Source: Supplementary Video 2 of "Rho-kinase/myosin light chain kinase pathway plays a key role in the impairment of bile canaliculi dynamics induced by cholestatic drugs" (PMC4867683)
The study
The authors use human HepaRG cells and primary human hepatocytes, which form bile canaliculi (BC, the lumens between hepatocytes that receive bile) in culture. They film the BC with and without cholestatic compounds and test the part played by Rho-kinase, myosin light chain kinase and myosin.

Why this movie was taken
It is one of the untreated baseline recordings. The cells are conventionally cultured primary human hepatocytes (label: "CCHH untreated cells"), from adult donors, with no drug. Phase contrast only, with no fluorescent marker; in phase contrast the paper treats bright objects of suitable shape and area as BC. It describes large saccular BC that branch into smaller tubular ones in these cultures. Layout: one wide field, with a small white box near its top right enlarged in the inset. One image per minute for 4 h at 37 °C with CO2; playback 600x. Printed scale bar 50 µm (wide field). No clock is printed.

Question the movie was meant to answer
Do the bile canaliculi of untreated primary human hepatocytes change in size, shape or connections over time, and if so, how?

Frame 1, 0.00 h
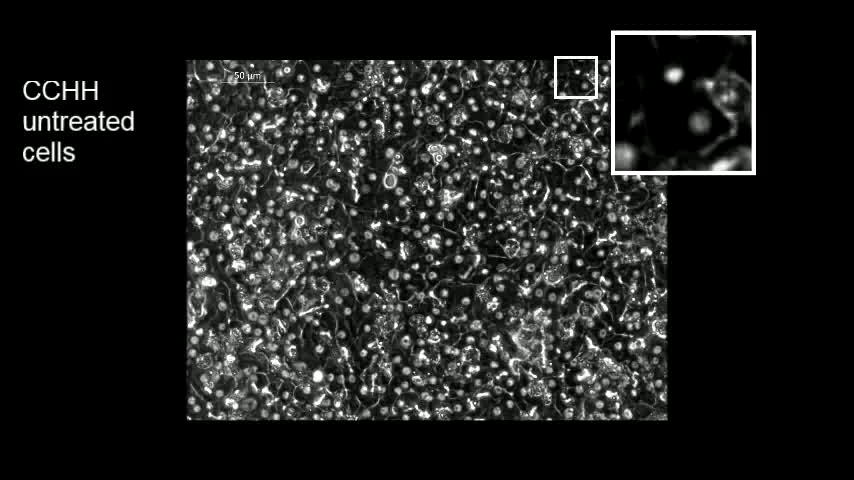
Adult human hepatocytes form a confluent, polarised sheet here, with lumens already enclosed between them. Each bile canaliculus is a space between the apical membranes of adjoining cells, sealed by tight junctions. In liver generally, transporters such as BSEP and MRP2 pump bile salts and other solutes into this space, and water follows by osmosis. A pericanalicular actomyosin belt, controlled by Rho-kinase and myosin light chain kinase, can then squeeze the lumen and help move bile along. This untreated recording asks whether the canaliculi keep opening, narrowing or reconnecting without any drug.

At the start, the cells lie edge to edge, with round, moderately bright nuclei in dark cytoplasm; some appear to have two, as hepatocytes often do. Between the cells lie short, very bright rods, beads and a few branched pieces, probably open canaliculi. Thinner lines continue along cell borders and may be narrow canaliculi or simply cell edges. Open lumen is therefore patchy rather than one continuous network. Granular, highly refractile cells scattered through the sheet are probably stressed, dying or lying on top. In the enlarged region, a grey round body at the centre is probably a nucleus, while a compact bead above it, about twice as bright and roughly 5 µm across, is more likely a small canaliculus; a bright segment at the lower edge may be another. Phase contrast alone cannot settle these identities, and one frame cannot show contraction.

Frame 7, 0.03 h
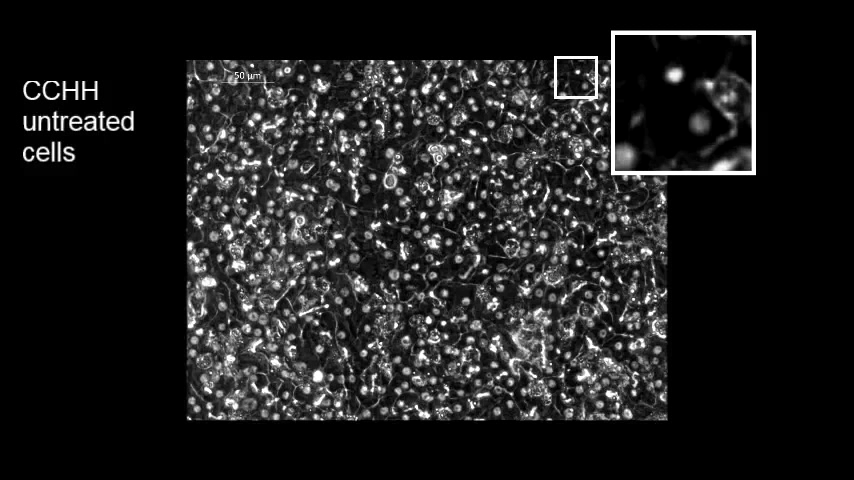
The canaliculi hold their shape over these first two minutes or so. The bright rods and branched pieces between hepatocytes keep the same width, length and connections, and the nuclei and granular cells beside them stay in place. In the enlarged region, the thin angled border below the granular cell looks slightly crisper, but it neither shifts nor widens, so this is not evidence of a lumen opening.

This stillness does not mean the canaliculi are inactive. Fluid secretion into each lumen may be roughly balanced by wall tension and outflow, or the lumens may be changing too slowly to show over an interval this short. In cultured mouse hepatocytes, canaliculi swell and collapse repeatedly during roughly the first 30 h after plating, then become narrower and steadier (PMC4743477), so any such cycle here needs a longer view. For now, the steady outlines make a useful reference for later changes in canalicular width or connection.

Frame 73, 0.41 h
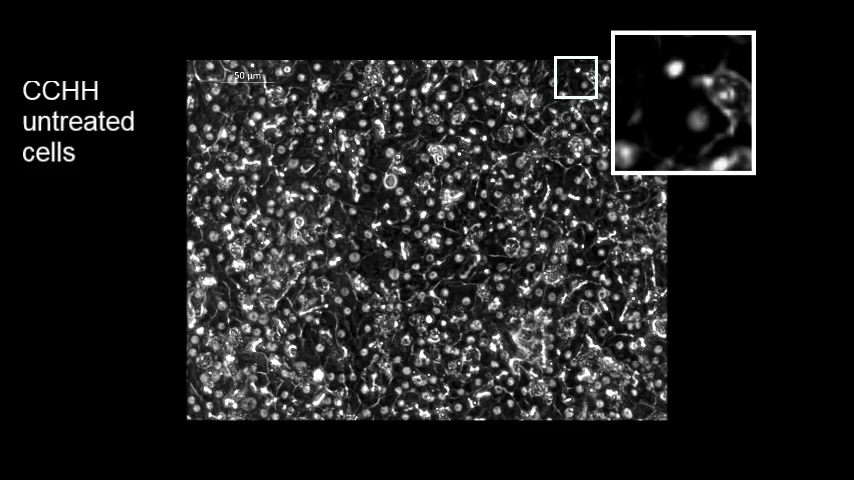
Most hepatocytes keep their canaliculi in place over these 23 minutes, but single lumens are already drifting in volume in opposite directions. A long canaliculus made of two separate pieces, near one edge of the sheet, has a lower piece whose bright area grows by about a fifth, and a broad rod near the bottom edge grows by about a tenth. A slanted canaliculus beside the sheet's middle loses about a tenth. There is no wave of closure or dilation, so each lumen seems to follow its own balance between secretion and outflow.

In the enlarged region, the bead above the central nucleus fills very slightly. The thin angled border beneath the granular cell loses its faint far end, and the bright segment at the lower edge becomes more compact. Local narrowing would fit this: actomyosin tension around a lumen could squeeze fluid along it or into a neighbouring branch. But the nuclei and granular cell also shift slightly, and thin borders elsewhere look fainter, so cell movement or a small focus change could explain much of that part. With no reopening seen, this is slow, local change, not yet a contraction cycle.

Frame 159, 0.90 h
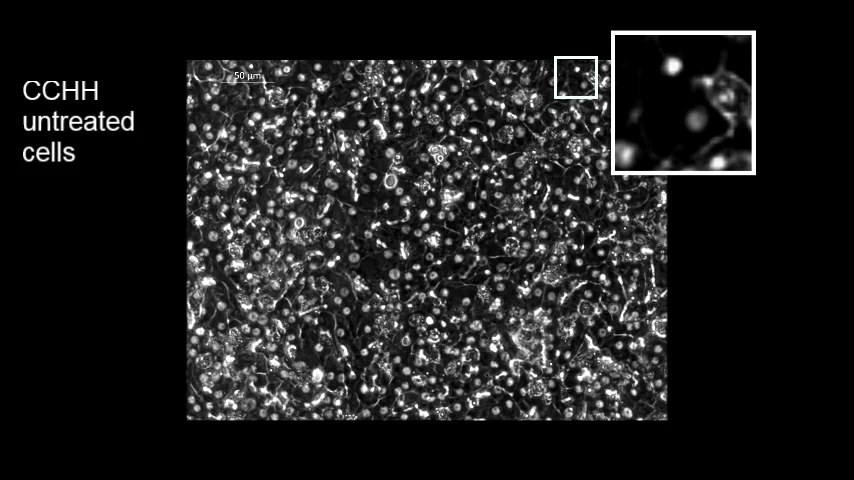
Individual canaliculi are now clearly filling or emptying over half an hour, while the hepatocytes around them stay put. The lower piece of the long canaliculus near the sheet's edge grows by about a third more, a canaliculus with several arms in the lower part of the sheet starts to swell, and a small bead appears between two thin curved canaliculi just below the sheet's middle. The slanted canaliculus beside the middle does the opposite and loses nearly a third of its bright area, its long lower arm fading first. Neighbouring nuclei keep their size, so this is not a general focus change. Secretion probably exceeds outflow in some lumens, while others lose fluid through contraction, drainage or leakage.

In the enlarged region, the bead above the central nucleus keeps filling, by about a tenth. The lower canaliculus goes from a slanted, elongated body to a smaller, rounder bead, and the arc of bright beads continuing from it just outside the enlarged box thins too. That makes real narrowing of this lumen more likely than a tilt, though no fluid movement is visible.

The angled border beneath the granular cell is distinct again, so its earlier shortening was probably a focus or contrast change.

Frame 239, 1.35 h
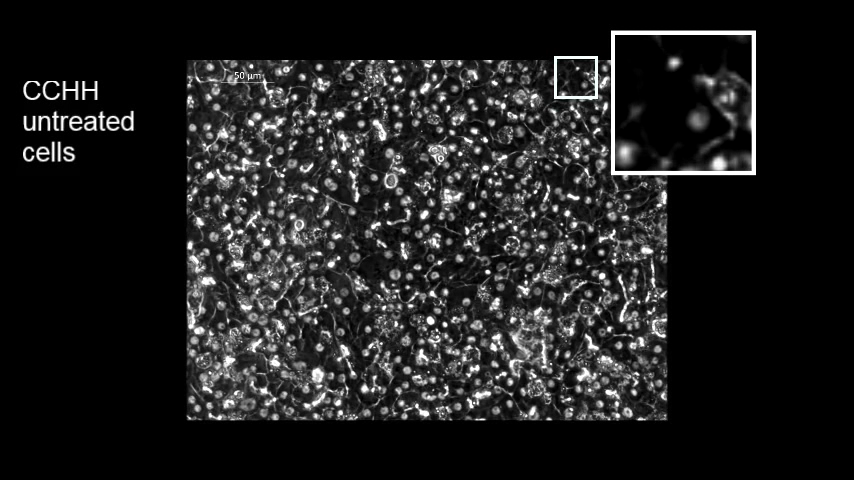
One small canaliculus in the enlarged region is probably contracting, the fastest single-lumen change so far. The very bright bead above the central nucleus, sitting on a thin cell border, stays nearly full until about 1.2 h, then loses almost half its area within about 5 minutes and more than half by the end. The nucleus below it keeps its size and the granular cell stays sharp, so a general focus change is unlikely, though a local tilt or shift in depth is not excluded.

Pericanalicular actomyosin, activated through Rho-kinase and myosin light chain kinase, could squeeze such a lumen and push its fluid along the border, but leakage could also empty it this fast. The lower bead stays compact without reopening.

Other lumens keep filling meanwhile. Both pieces of the long canaliculus near the sheet's edge, the canaliculus with several arms and the broad rod at the bottom edge all widen, while the slanted canaliculus beside the middle has almost lost its lower arm. Near the middle, two bright pieces seen at the start now form one continuous hooked lumen, so a narrow link between them has probably filled. Emptying and filling are therefore local, not synchronised across the sheet.

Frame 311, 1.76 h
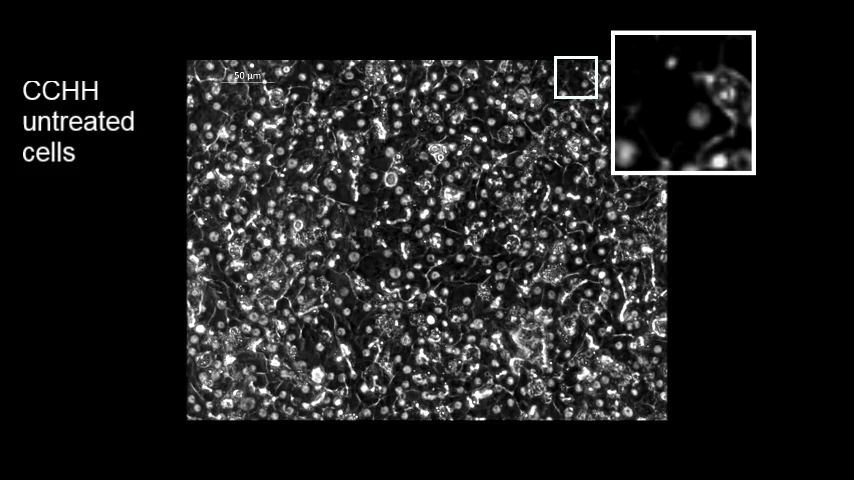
A broad canaliculus at one edge of the sheet suddenly collapses, the largest emptying so far. Near 1.6 h this wide, lobed lumen loses more than half its bright area in roughly 8 minutes, most of it in one step, and shrinks to a small wedge with a thin line running from it along the cell border. Nuclei beside it do not change. Contraction of its actomyosin belt could expel fluid along that border, or a junction could give way and leak; nothing here separates the two.

The small canaliculus above the central nucleus stays narrow, and its bead loses another third, so the probable contraction I described is not followed by refilling within these 25 minutes. Sustained tension, or outflow at least matching secretion, could hold it there. The lower bead stays compact and bright, so nothing here shows fluid passing between them.

Other hepatocytes keep filling their lumens. The two pieces of the long canaliculus near the sheet's edge widen until the dim gap between them brightens, the curved canaliculi just below the middle thicken together with the bead between them, and the broad rod at the bottom edge reaches about twice its starting area. Fast emptying and slow filling thus run side by side in different lumens.

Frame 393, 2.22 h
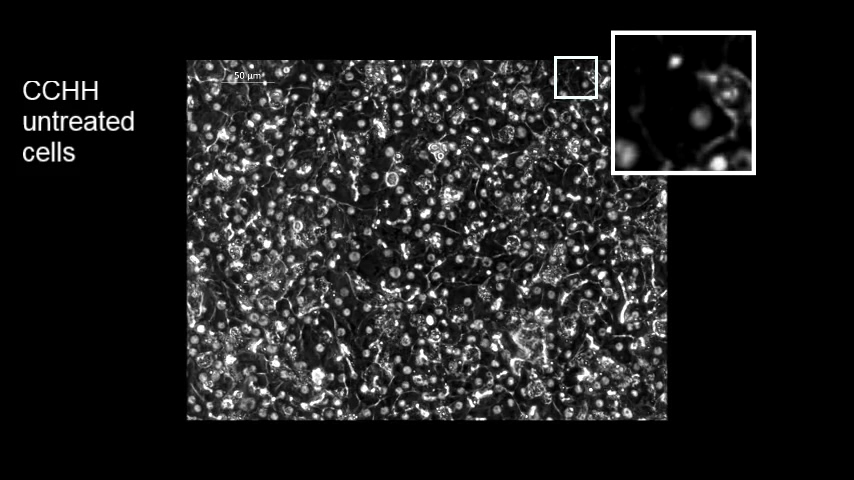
The small canaliculus above the central nucleus is refilling. After its lowest point near 1.8 h, its bead grows and brightens steadily, regaining about half of its minimum area by the end. The thin cell border to the left of the nucleus becomes crisper at the same time, so a slight focus shift may add to this, but the rise is gradual and the nucleus keeps its size, which favours a real gain in volume. Relaxation of pericanalicular actomyosin, while transporters keep drawing in water, would produce it; so would resealing after a leak. The lower bead stays compact and bright, with no visible sign of exchange.

Other lumens are in different phases. The curved canaliculi just below the middle go on swelling, and the long canaliculus near the sheet's edge now looks like one thick lumen with its two pieces joined. The broad rod at the bottom edge has turned the other way and shrinks by about a fifth, the collapsed lumen at the sheet's edge stays small, and the slanted canaliculus beside the middle stays nearly empty. Opposite changes at the same moment cannot come from one focus shift, so the hepatocytes appear to regulate each lumen separately.

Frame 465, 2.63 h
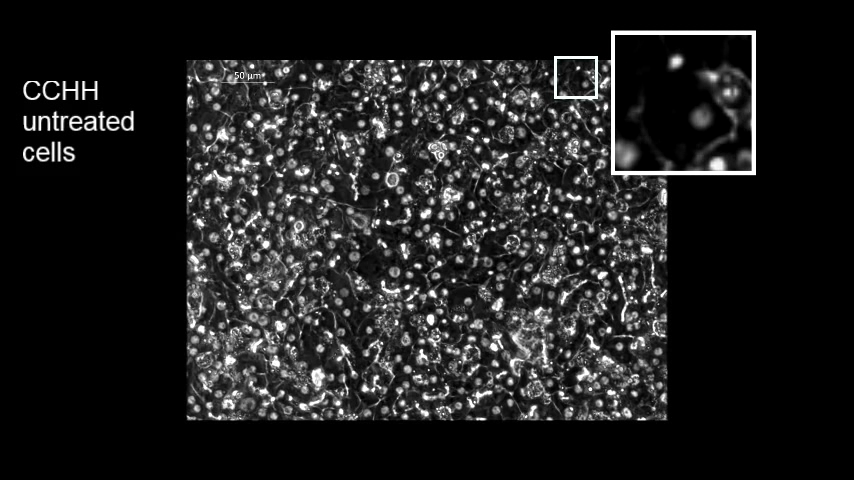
The small canaliculus above the central nucleus goes on refilling, its bead growing by about 40% over these 25 minutes while the nucleus beneath keeps its size. A lumen that gains volume so evenly is probably secreting against relaxed walls. The lower bead persists without swelling or emptying.

The long canaliculus near the sheet's edge empties instead. Just after reaching its widest, its lower piece loses about a quarter of its bright area within about 8 minutes near 2.3 h, and its upper piece starts to thin. The canaliculus with several arms loses part of its width at nearly the same time, although it lies on the far side of the sheet. Meanwhile the slanted canaliculus beside the middle, which had nearly closed, brightens and widens again along its upper arm, a visible reopening. The curved canaliculi just below the middle are now more than twice their starting area.

A hazy oval appears abruptly beside a long thin border near the middle of the sheet, minutes after a similar blurred body lay some distance away. It has no growth phase and is blurred while its neighbours are sharp, so it is probably a loose cell or fragment drifting above the sheet, not a newly opened lumen.

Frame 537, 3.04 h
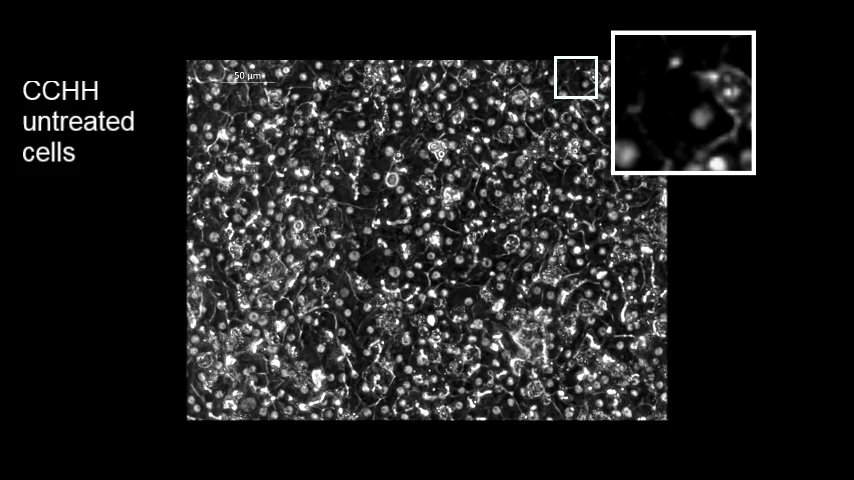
The small canaliculus above the central nucleus narrows again, which completes one observed cycle of emptying and refilling. Its bead keeps growing until about 2.9 h, reaching a little over 60% of its earlier maximum, then loses about 30% of its area within a few minutes and nearly half by the end. The nucleus below keeps its size and the lower bead stays bright, so a general loss of focus is unlikely, although a local tilt remains possible. The two collapses lie about 1.6 h apart, and each drops much faster than the lumen refilled between them. Rho-kinase and myosin light chain kinase could drive such a squeeze through myosin once the lumen is full; intermittent leakage could look similar.

Two other canaliculi empty at nearly the same time. A sac-like lumen in the upper part of the sheet shrinks by half between about 2.8 and 2.93 h, leaving a thin bent line, and a short rod just above the middle loses about a third near 2.9 h. Their nuclei and the hooked lumen next to the rod do not change. The curved canaliculi just below the middle stay wide, so the coincidence does not extend across the sheet. The hazy oval is gone within minutes, which supports a drifting cell or fragment.

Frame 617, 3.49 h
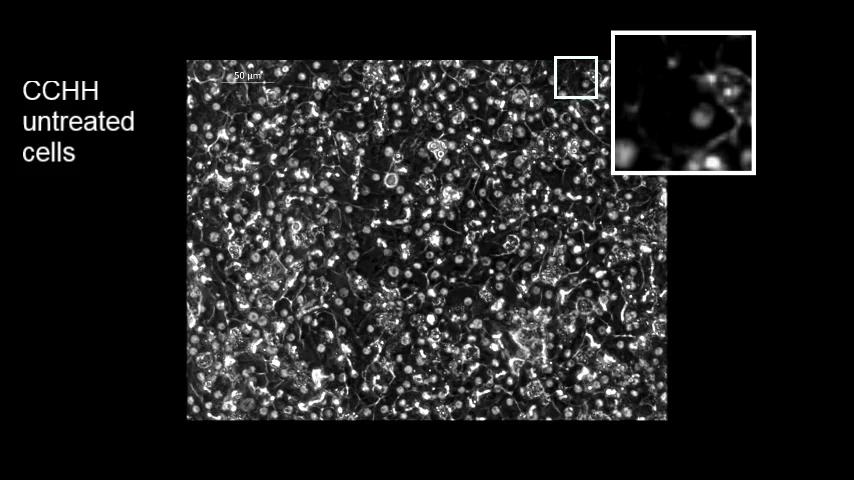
The small canaliculus above the central nucleus keeps narrowing and loses about half of its remaining area by the end, so its second collapse has not yet been followed by refilling. Sustained actomyosin tension, or outflow exceeding secretion, could do this. The nucleus keeps its size, but the left-hand border fades by the end, so a shift in focus or cell height may account for part of the dimming.

The lower bead stays bright. The paler lobe beside it looks like a separate body, already present at 3.04 h and now somewhat clearer, so it is not evidence that fluid has passed from the upper lumen.

The curved canaliculi just below the sheet's middle now empty. The bead between them shrinks to a faint smudge over the interval, and the right-hand lumen, wide until then, loses about a third of its bright area in a step at the very end. The nuclei beside them look unchanged. This is another full rise and fall in untreated cells: slow swelling over two hours or more, then a much quicker loss. The sac-like lumen that collapsed earlier widens slightly, as does the broad one at the sheet's edge, so refilling elsewhere continues. The two isolated bright rings in the sheet keep their diameters of roughly 8 and 11 µm.

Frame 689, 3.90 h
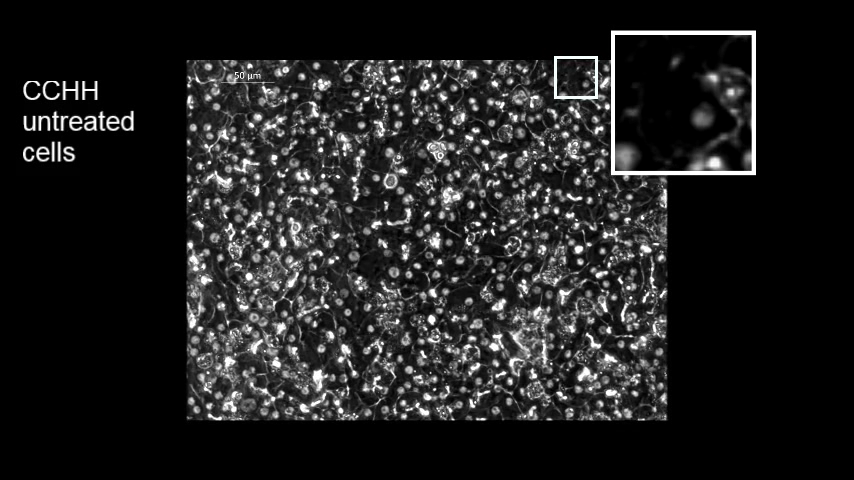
The small canaliculus above the central nucleus does not refill before the recording nears its end. Its compact bead gives way to a dimmer, slanted streak, most clearly in the last 10 minutes or so. A lumen losing volume could flatten like this between its two hepatocytes, with sustained actomyosin tension or outflow keeping it narrow. The nucleus keeps its size but looks softer, so a tilt or small change in cell height may also contribute. The record for this lumen is narrowing, a substantial refilling and a second, deeper narrowing. The lower bead stays bright without broadening.

Other hepatocyte lumens move in both directions. The right-hand curved canaliculus just below the middle thins to a line, close to its starting width, and the bead beside it disappears. The short rod just above the middle shrinks in steps to under half its size at the start of this interval. In contrast, the broad lumen at the sheet's edge, which collapsed near 1.6 h, has been refilling for over an hour and regains about two thirds of its area before the collapse, and the sac-like lumen above also swells again. Untreated cells therefore empty and refill individual canaliculi, large and small, on their own schedules. Pressure, flow and myosin activity remain unseen here.

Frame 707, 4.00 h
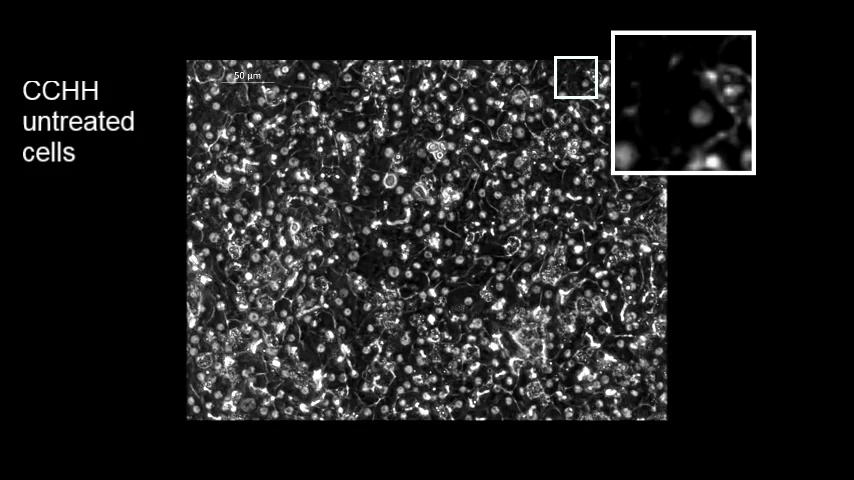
The small canaliculus above the central nucleus ends the recording still narrow, a faint slanted streak with no refilling in these last six minutes. Its second narrowing therefore stays open-ended: sustained actomyosin tension could hold it, but so could continued outflow or weak secretion. The lower bead stays bright without clear swelling, and most other lumens barely change over so short a time.

The most obvious change is at a granular body near the sheet's middle, where a larger, streaked oval suddenly covers it and then stays. Just before, a similar hazy shape lay over cells about 50 µm away and vanished as this one appeared. A loose cell drifting over the sheet explains both best, rather than a cell swelling or a canaliculus filling.

Over four hours, then, these untreated hepatocytes fill and empty several canaliculi, each largely on its own schedule, while the cells and most lumens keep their places. The lumens that complete a cycle fill over an hour or more and often empty within minutes. That is compatible with rhythmic contraction and relaxation of individual canaliculi, but transfer of fluid from one lumen to another is not demonstrated.

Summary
Human hepatocytes seal bile canaliculi between their apical membranes. From other work, secreted bile acids and other solutes draw in water and expand the lumen against a subapical actomyosin cortex (PMC9930133), and Rho-kinase and myosin light chain kinase regulate that tension. Lumen volume reflects secretion, outflow and squeeze.

The sheet stays confluent for four hours, with most nuclei and canaliculi in place, but many lumens change volume. The small canaliculus in the enlarged region fills slowly until about 1.0 h, loses half its area around 1.3 h, reaches a minimum near 1.8 h, refills steadily to about 60% of its maximum by 2.9 h, then collapses again and ends as a faint streak. Larger lumens do similar things. Curved canaliculi just below the sheet's middle more than double by about 2.6 h; the right-hand one returns to its starting width by 3.9 h. A broad lumen at the sheet's edge collapses within minutes near 1.6 h and later partly refills. Nuclei beside these lumens keep their size, which argues against general defocus.

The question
Largely answered. Canaliculi of untreated primary human hepatocytes change in size and shape, and several complete a cycle. Compare the enlarged region at 0.90, 1.76, 2.86 and 4.00 h; the curved pair at 0.00, 2.63 and 3.90 h; and the broad edge lumen at 1.35, 2.22 and 4.00 h. Where a fall is abrupt it takes minutes, while filling takes an hour or more; other lumens shrink gradually. Timing differs between lumens, and no sheet-wide closure or dilation occurs. Repeated swelling and collapse of canaliculi is also known from cultured mouse hepatocytes (PMC4743477).

Connections also appear to change: the long canaliculus near the sheet's edge goes from two pieces to one by about 2 h and separates again as it thins, probably because a narrow link fills and empties. Four hours is too short to show a regular period. I followed about ten clearly changing lumens, so the fraction that cycles is not known. Phase contrast shows neither fluid flow nor myosin activity, so the cause of emptying is untested here.

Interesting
1. Filling is slow and several emptyings are abrupt. The lumen may relax, fill and then contract once stretched, or a junction or outlet may give way at a threshold pressure. Confidence is high for the asymmetry in the enlarged lumen, low for its cause. Filming a fluorescent bile acid with labelled myosin and ZO-1 would show whether myosin rises before the fall, and whether dye leaves along the canaliculus or leaks out.

2. Near 2.8–2.9 h, three separate canaliculi empty within about 6 minutes of each other, while the curved pair stays wide. They could share a signal such as a calcium wave, or simply coincide. Confidence is low. Calcium imaging, with many lumens tracked for longer, would test this.

3. Two bright pieces near the middle become one hooked lumen by 1.35 h and stay joined to the end, unlike the long canaliculus, whose link is temporary. The first may be a lasting fusion, the second only a link that opens and closes. Confidence is moderate for the change in continuity, low for fusion. Photobleaching a luminal dye would test whether the pieces share fluid.

